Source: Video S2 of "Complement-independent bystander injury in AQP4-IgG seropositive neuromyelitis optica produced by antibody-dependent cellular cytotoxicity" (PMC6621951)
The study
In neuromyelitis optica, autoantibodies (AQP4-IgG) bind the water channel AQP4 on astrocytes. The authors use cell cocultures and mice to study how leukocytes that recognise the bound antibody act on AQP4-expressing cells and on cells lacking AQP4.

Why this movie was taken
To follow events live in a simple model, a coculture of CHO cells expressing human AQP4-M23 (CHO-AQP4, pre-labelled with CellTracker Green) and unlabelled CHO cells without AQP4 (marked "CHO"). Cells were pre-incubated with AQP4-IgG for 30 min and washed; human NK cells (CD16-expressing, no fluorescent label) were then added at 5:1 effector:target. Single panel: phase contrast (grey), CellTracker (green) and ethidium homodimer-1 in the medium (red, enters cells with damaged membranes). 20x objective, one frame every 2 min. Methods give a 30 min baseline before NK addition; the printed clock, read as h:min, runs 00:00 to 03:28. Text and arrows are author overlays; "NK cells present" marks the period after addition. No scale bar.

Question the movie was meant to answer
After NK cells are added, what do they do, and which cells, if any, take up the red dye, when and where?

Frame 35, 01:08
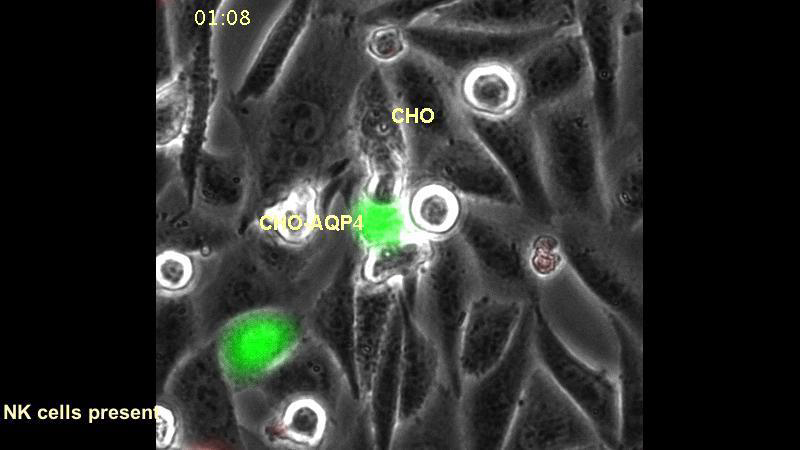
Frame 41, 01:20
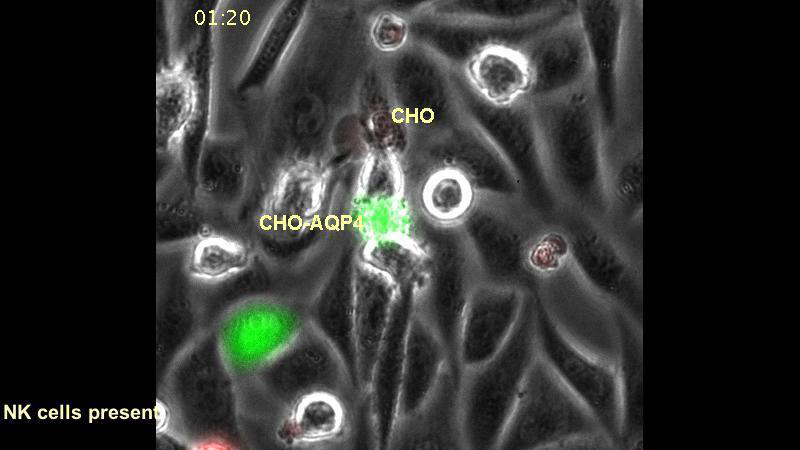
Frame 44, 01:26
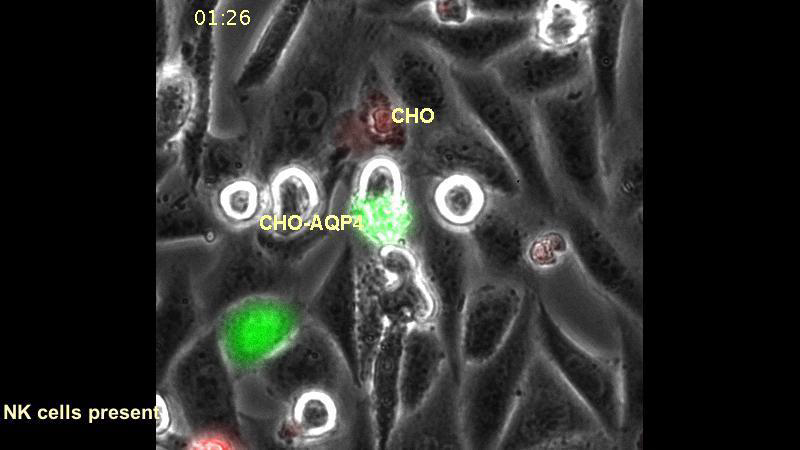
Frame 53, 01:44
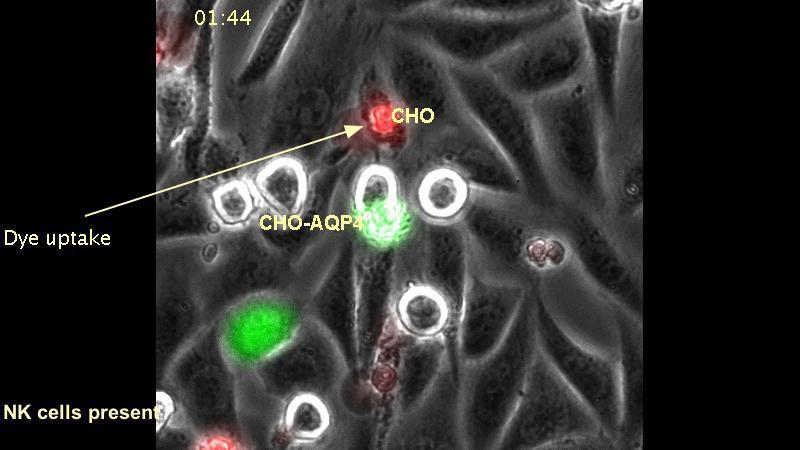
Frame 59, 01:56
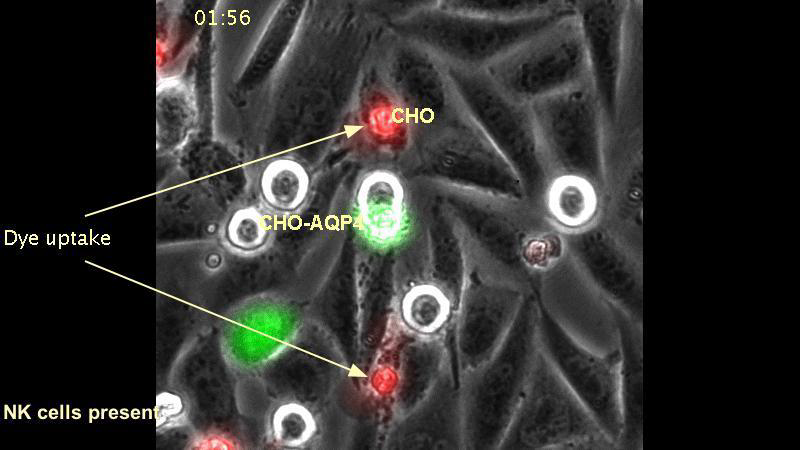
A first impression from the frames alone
The antibody-coated target outlasts both antibody-negative bystanders by about 65-85 min, despite nearly continuous NK contact. Seen: ethidium enters the neighbour above at about 01:18 and the spindle-shaped neighbour below at about 01:38. The coated target stays dye-free until about 02:44, although one NK cell overlaps it almost throughout. Known: CD16 engagement should aim granules at the coated cell, so it would be expected to fail first. Inference: the coated membrane may repair or shed pores better. Other options are that AQP4 expression or dense bound IgG changes pore insertion or swelling, or that granules are discharged away from the antibody-rich contact. The notes report the same order in the paper's complement movie, so the cause may lie in the target cell rather than in NK aiming.

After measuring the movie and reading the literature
Attacked target changes shape first, leaks last
In this one film the single antibody-coated cell that was attacked let in the death dye about 66 to 88 minutes after two uncoated neighbours, but it had already changed shape under the killer cells before either neighbour did, and the film cannot say why it leaked late.

The first reader saw correctly. In this field, 2 of 2 uncoated neighbours take up ethidium (01:18 and about 01:39) before the 1 attacked coated cell does (02:46), gaps of 88 and about 67 minutes. Bright NK halos do not hide an earlier rise: at most 2% of target pixels are saturated, and the rest stay flat until frame 84.

What cannot be tested comes first. Nothing in the film reports pores, calcium, caspases or granules, there is no second NK movie, and the sample is three cells. Any mechanism is therefore inference.

What is seen limits the reader's idea of a coated membrane that resists. NK cells settled on the target first. Between about 00:48 and 01:02 its green body shortened by 30-40% between the two NK cells, while a second coated cell, not under such attack, changed by about 8%. The upper neighbour's texture first changed at 01:04-01:06 and the lower's at 01:26, and each leaked 12-14 minutes later. So the target responded before the neighbours, if only narrowly before the upper one, and lost its barrier last, with a final swelling at frames 82-83. Against reading this as apoptotic rounding, its width never changed; it may have been squeezed or pulled along one axis.

I favour slow, apoptosis-like injury of the target and fast lysis of the neighbours, at about even odds. Both modes are established for cytotoxic lymphocytes, and single CD16-mediated kills are known to take from 12 minutes to nearly 3 hours, so ordinary variation may suffice. Special protection of the coated cell is less likely: the paper describes killing at 30 minutes as largely restricted to coated cells, the dead fraction of coated cells at 1 hour is not lower than that of close neighbours, though the denominators differ, and the complement movie is mixed, with coated cells last in one cluster and first in another.

The order is already in the source paper: text and Fig. 3b show neighbours red at 90 minutes and the target at 120. The lag is not discussed, and the '+120' panel matches frames near 02:54-02:58, about 145 minutes after addition if NK cells entered at 00:30. What remains is exact timing and an early shape change in one cell.

Verdict: a real, published sequence; better membrane repair is not supported and not needed, though not excluded for this one cell. Many target-neighbour pairs with a caspase or calcium reporter would decide.

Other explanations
1. Ordinary cell-to-cell variation (about 25%). For: n=1 target; CD16-driven kills take from within 12 min to almost 3 h; only about a quarter of coated cells were dead at 1 h (Fig. 6d), so dye-negative coated cells are common then. Against: nothing here excludes it.
2. Better repair or lower pore sensitivity of the coated membrane (reader's; about 10%). For: repair of perforin damage exists, and long dye exclusion fits. Against: killing at 30 min is described as largely restricted to CHO-AQP4; mixed order in complement; dead fraction at 1 h is not lower in coated cells (about 0.27) than in neighbours within 100 um (about 0.20), although denominators differ. Not excluded for this cell.
3. Granules delivered mainly to the neighbours (about 12%). For: the upper NK touches both cells when the upper neighbour changes; the width result leaves open that the target was squeezed, not injured, early; Fig. 7 itself draws local discharge onto an adjacent cell. Against: granules not imaged; perforin is stained on both cell types (Fig. 3a).
4. Red hidden by halo or display scaling (under 3%): excluded by a check.
These overlap: variation is compatible with any mechanism.

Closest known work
PMC6621951 (source, opened): nearest; same cells and same dye order in text and Fig. 3b. Left as new: exact onsets, the understated lag, the early one-axis shortening of the target, and the 12-14 min neighbour interval; all from 3 cells.
PMC8008054 (opened, passages): CD16-mediated kills within 12 min to almost 3 h; spans both intervals; all targets opsonised.
PMC9043813 (opened, passages): CTL targets die by apoptosis then secondary necrosis, or by primary necrosis, with the assay previously established for NK cells; no bystanders.
PMC5216932 (opened, passages): NK92-MI often stay over 1 h on adherent targets; death scored by blebbing or rounding then lysis; no antibody or bystander comparison.
PMC8410835 (opened, passages): sublethal perforin hits are repaired and add up; CTL, not NK.
PMC6122987 (opened, passages): CD16 shedding aids detachment and serial kills.
PMC6198534 (abstract opening only): complement bystander injury.

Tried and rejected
First crop missed the cells, redone. Green area, solidity and texture of the target were partly corrupted by NK halo, by exclusion of yellow pixels late on, and by an arrow crossing the second target at frame 55; replaced by profiles on unsaturated pixels. 'Rounding' in my first draft was too strong: the width control shows no horizontal shrinkage. Upper-cell red falls after frame 86 because the NK cell moves onto it. Other red spots at the left and bottom edges were not used: cut off or with unclear NK contact history. Searches for bystanders lysing before opsonised targets found only the source. Tests the claim needs and that cannot be run here: many target-bystander pairs, caspase or calcium reporter, NK plus control IgG movie.

